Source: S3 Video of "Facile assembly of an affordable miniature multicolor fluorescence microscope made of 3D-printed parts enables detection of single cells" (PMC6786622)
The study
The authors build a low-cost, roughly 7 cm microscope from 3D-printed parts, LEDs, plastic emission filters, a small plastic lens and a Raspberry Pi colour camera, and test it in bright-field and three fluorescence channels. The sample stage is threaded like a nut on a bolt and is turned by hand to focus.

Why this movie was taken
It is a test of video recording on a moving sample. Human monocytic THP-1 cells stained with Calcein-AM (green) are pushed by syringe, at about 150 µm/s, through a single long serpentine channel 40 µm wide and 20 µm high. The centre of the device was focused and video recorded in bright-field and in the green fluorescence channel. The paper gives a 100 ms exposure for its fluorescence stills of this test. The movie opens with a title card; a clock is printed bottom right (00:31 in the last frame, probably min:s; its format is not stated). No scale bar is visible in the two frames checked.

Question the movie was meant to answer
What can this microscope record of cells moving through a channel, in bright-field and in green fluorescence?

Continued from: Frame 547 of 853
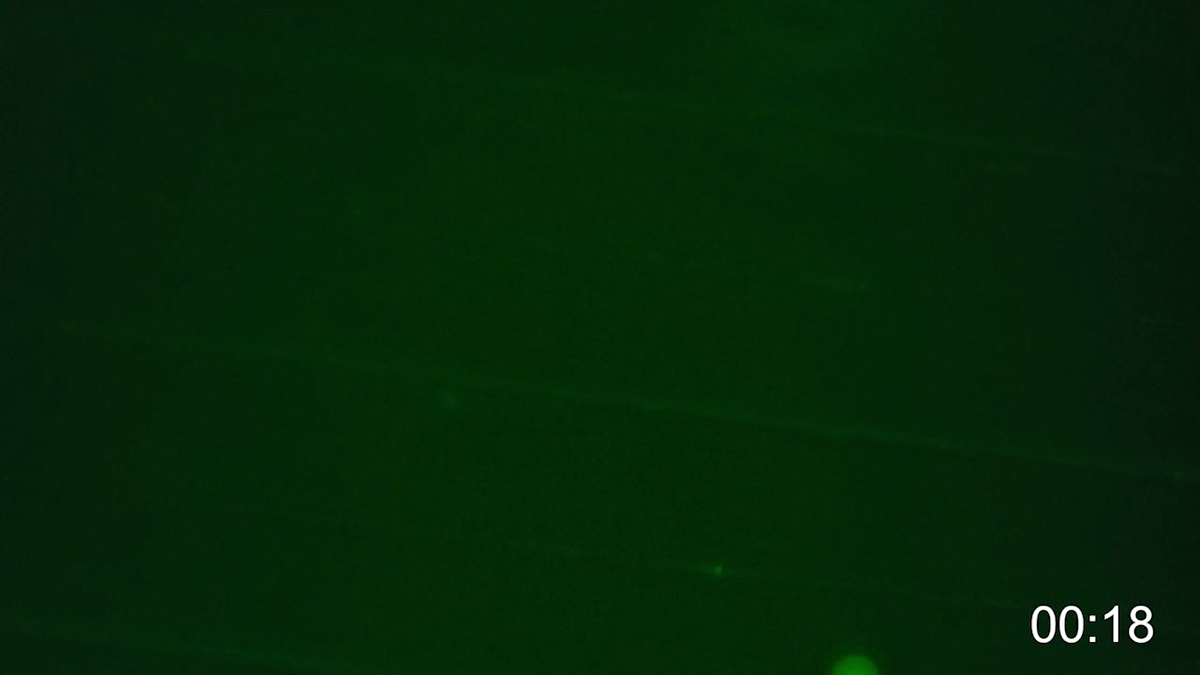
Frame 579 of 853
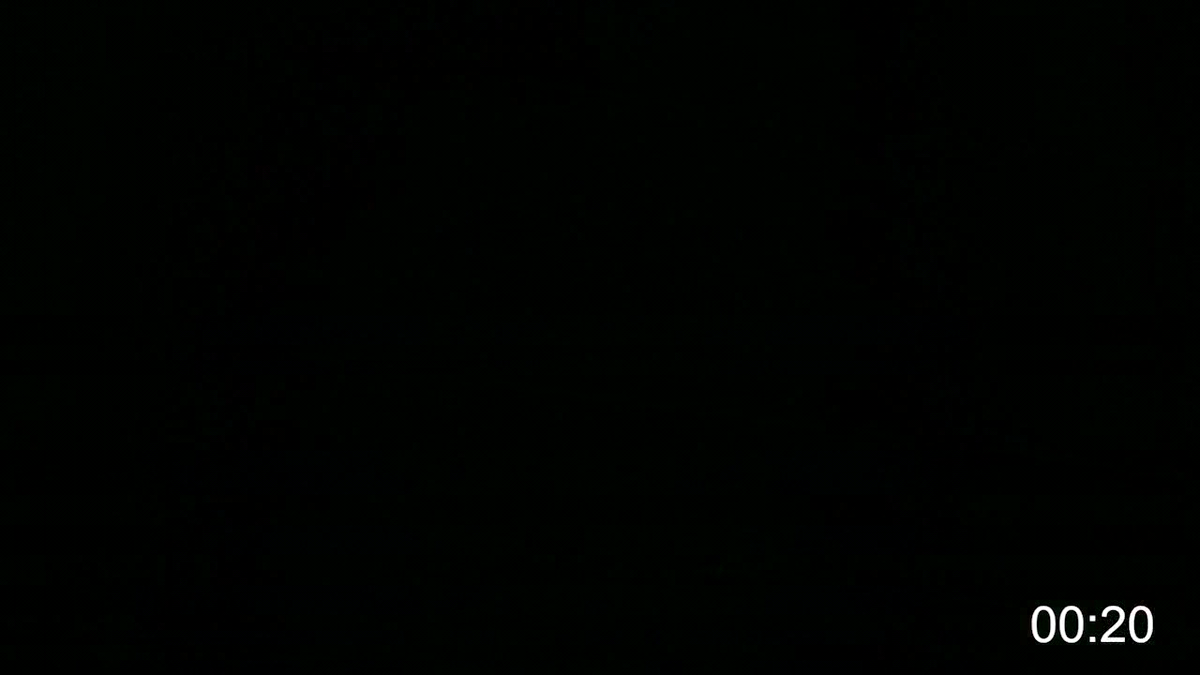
The flow carries the calcein-bright THP-1 cell out of view early in 00:19, and no other living cell appears before the picture darkens. In its last steps the cell's visible part shifts along the run, roughly parallel to the walls, at about 130–160 µm/s if a lane is 40 µm, close to the bright-field cell and to the stated 150 µm/s. Because the cell is partly cut off, this is rough, but it continues the slowing of this same cell from about 275 µm/s, so the syringe-driven flow has probably settled after a faster spell.

The loss of signal that follows is not a change in the cells. The background glow, wall lines and fixed speck all fade together within about half a second, after the cell has gone. Dye leakage, cell death or bleaching should not remove light scattered by walls. The clock stays bright, so an editing fade is likeliest, though switching off the excitation would look similar. Nothing can be said about cells at 00:20.

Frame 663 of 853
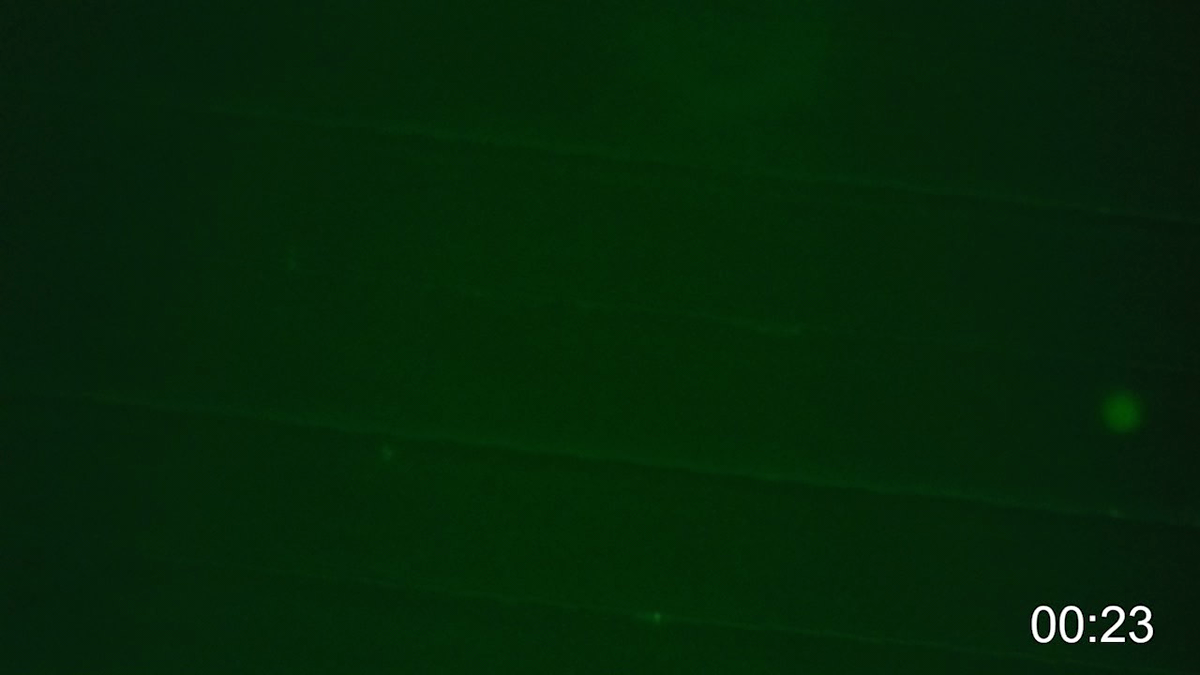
Living THP-1 cells are still passing through the serpentine, keeping their calcein, and the flow is at its fastest so far. The same walls and fixed specks return after the dark moment, but shifted by about 20 µm and turned by about a degree. That favours an editing cut to another stretch of recording, or a nudge of the device.

A cell crosses the corner of the view at 00:21, and a second follows in the same run from late 00:22, leaving early in 00:23. If a lane is 40 µm, the first jumps about 80 µm in 0.16 s, or roughly 500 µm/s, and the second moves at about 470 µm/s. That explains why each is so briefly seen, and why the run stays empty for more than a second between them. Both remain nearly round, with at most 2–3 µm of extra length along the flow, so even this speed does not visibly deform them.

By 00:23 a third cell has just appeared in the next run but one. It spans about 9–11 µm and was absent 0.16 s earlier. It comes in at the opposite side of the view from the other two, as expected for the alternating flow already seen.

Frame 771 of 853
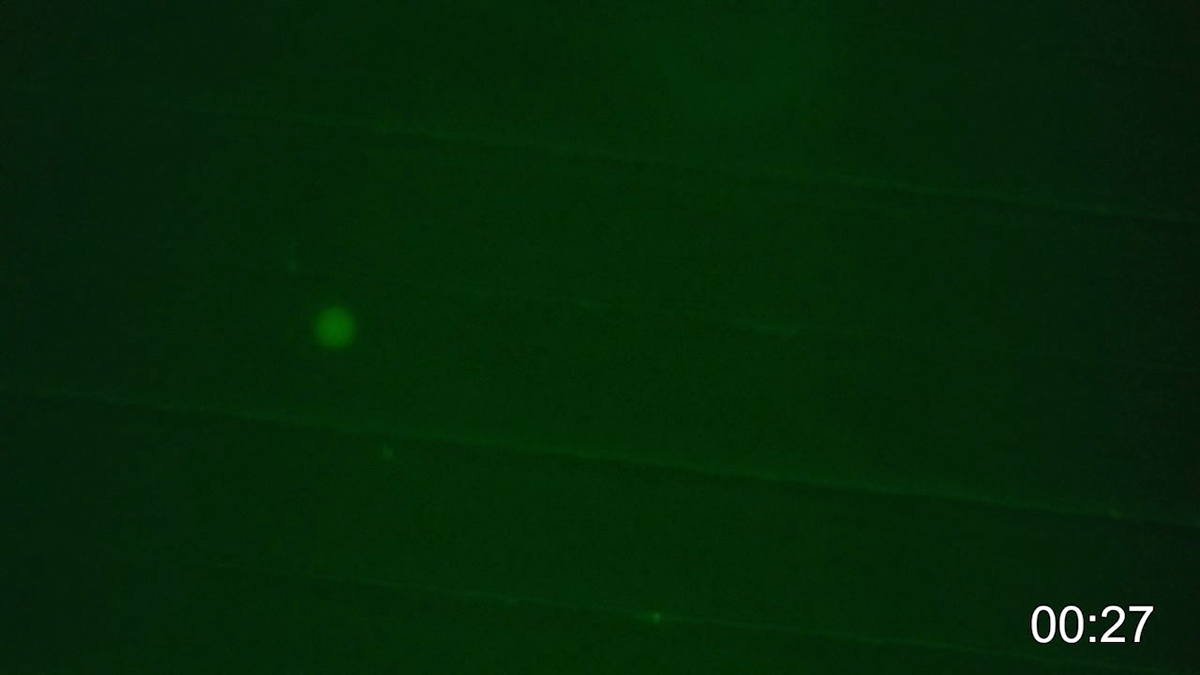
The flow carries two calcein-bright THP-1 cells, one after the other, along the same run in the same direction, and its speed clearly varies over time. The cell that entered at 00:23 slows as it crosses, from about 305 to 190 µm/s if a lane is 40 µm, and leaves late in 00:24. The run then stays empty for a little over a second.

The second cell enters at 00:26 at about 125–130 µm/s, holds that speed for most of the view, then quickens to about 155 µm/s by late 00:27. Both cells keep about a third of the way across the lane, so distance from the side walls does not explain the changes. A cell sinking toward the floor would slow, but the second cell's acceleration does not fit that. Uneven syringe drive fits better, unless playback is altered. Pulsing at low flow rates is a known fault of motor-driven syringe pumps (PMC7231304), though how this syringe was driven is not visible.

The second cell stays round and bright while speeding up, so its membrane still holds calcein, with no sign of squeezing or damage.

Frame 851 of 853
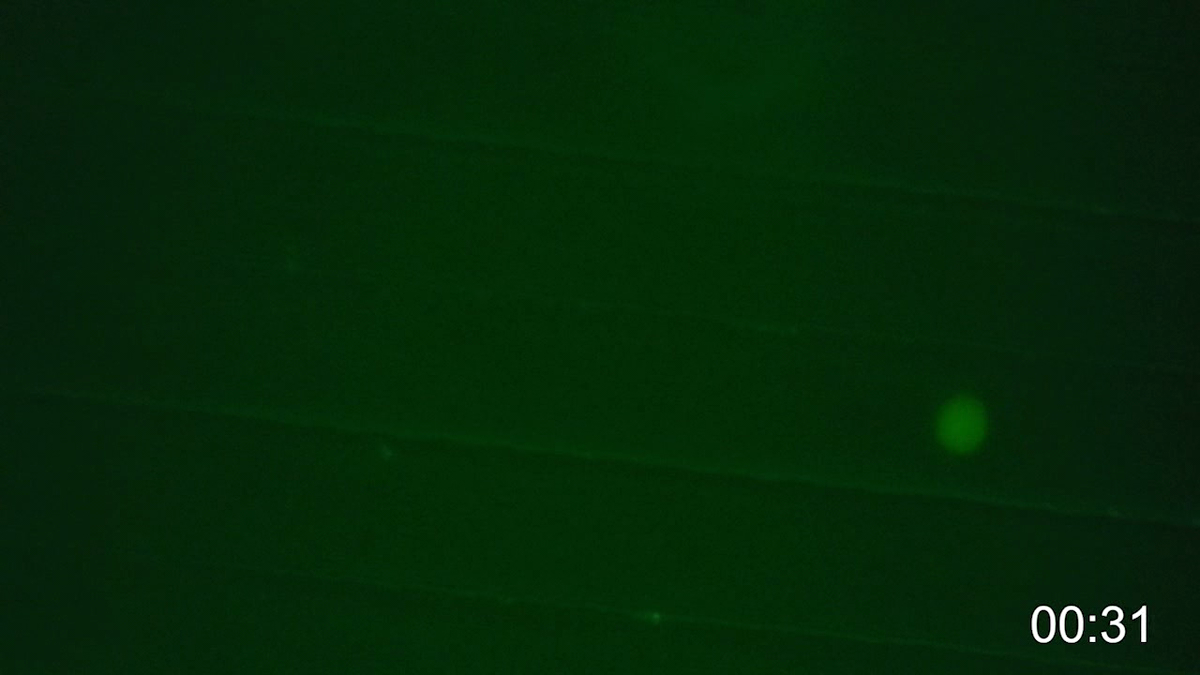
The flow slows until it almost stops while it still carries live THP-1 cells along the same run in the same direction. The second cell drops from about 155 µm/s to roughly 70, then 55 µm/s if a lane is 40 µm, and leaves at about 00:29. The run stays empty for about a second. At 00:30 another calcein-bright cell enters at about 90 µm/s and slows within less than a second to about 15 µm/s by 00:31.

This new cell rides near mid-lane, where fluid should be fastest away from floor and ceiling, and it moves freely before it slows, keeping its place across the lane. A failing or pulsing syringe drive explains this better than its lane position. Contact with the floor or ceiling could also hold back a single cell, and its depth is unknown; playback could still be altered.

It measures about 12 by 14 µm, slightly longer across the flow than along it, and keeps this shape as it slows. Neither motion smear nor wall squeezing explains that; natural irregularity or lens distortion probably does. The earlier cell dims toward the edge where the background also dims, so uneven illumination is likelier than dye loss.

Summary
A syringe drives THP-1 monocytic cells, which passively follow the laminar flow through the serpentine. In bright-field (00:00–00:08) the device is turned into focus and only debris shows. One probable cell then enters at 00:09, travels along a run at a steady 130 µm/s or so, and leaves early in 00:11. It stays round and keeps its place across the lane.

Fluorescence takes over at 00:14, and a calcein-bright cell is already crossing as the transition ends. Cells pass in alternate runs and move in opposite directions in successive fluid runs, as one folded channel should carry them. Esterases inside the cells have made calcein and their membranes hold it, so these cells were probably alive. The picture is dark at 00:20, probably an editing fade, and returns slightly shifted. In all, nine calcein-bright cells pass, singly or as one loose pair, about 9–14 µm across if a lane is 40 µm, without visible squeezing. Speed is about 300–360 µm/s at first, falls to about 130–160 by 00:18–00:19, reaches about 500 at 00:21, and dwindles to about 15 by 00:31. The drive was probably uneven, unless playback was altered.

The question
The movie answers it largely. In bright-field (around frames 237–427) the microscope records channel walls and a single moving body whose size, rim and speed fit a THP-1 cell, but not whether it lives. In fluorescence (frames 437–851) it records individual calcein-bright cells well enough to follow position, direction, changing speed and outline, with little smear. The fluorescence picture renews only about six times per second by the clock, so the fastest cells jump about 80 µm between views and are caught only two or three times. Neither mode shows a nucleus or organelles convincingly. The two modes are separate recordings, so no cell is seen in both, and unstained or dead cells could pass unseen in fluorescence. With no scale bar, sizes and speeds depend on the assumed lane width.

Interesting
1. The two cells sharing a run at 00:16 differed in calcein brightness, and the dimmer was also smaller (about 10 against 13 µm). Less dye-filled volume is a simple explanation; esterase activity, dye uptake, membrane leakage, depth and uneven illumination remain possible. Confidence in a specific cause is low. A test would add a dead-cell dye and a second, esterase-independent cytoplasmic dye, then compare with flow cytometry.

2. Cells arrived unevenly, with one pair and empty intervals of about a second or more. The pair was already about 60 µm apart and separating, so the cells were not stuck together. Gaps could come from settling or clumping upstream, both recognised problems for suspended cells such as THP-1 (PMC7019761), or from uneven drive. With so few cells, chance is equally plausible, so confidence is low. Counting many arrivals against a random model, with and without stirring or a density-matched medium, would help.

3. Cells stayed nearly round from about 15 to 500 µm/s. In a 20 µm-high channel, wall shear stress should be only about 0.05 Pa at 150 µm/s and 0.15 Pa at 500 µm/s in a watery medium, probably too weak to deform them. Confidence is moderate, limited by resolution. Raising flow or narrowing the channel, with and without an actin inhibitor, would test their stiffness.

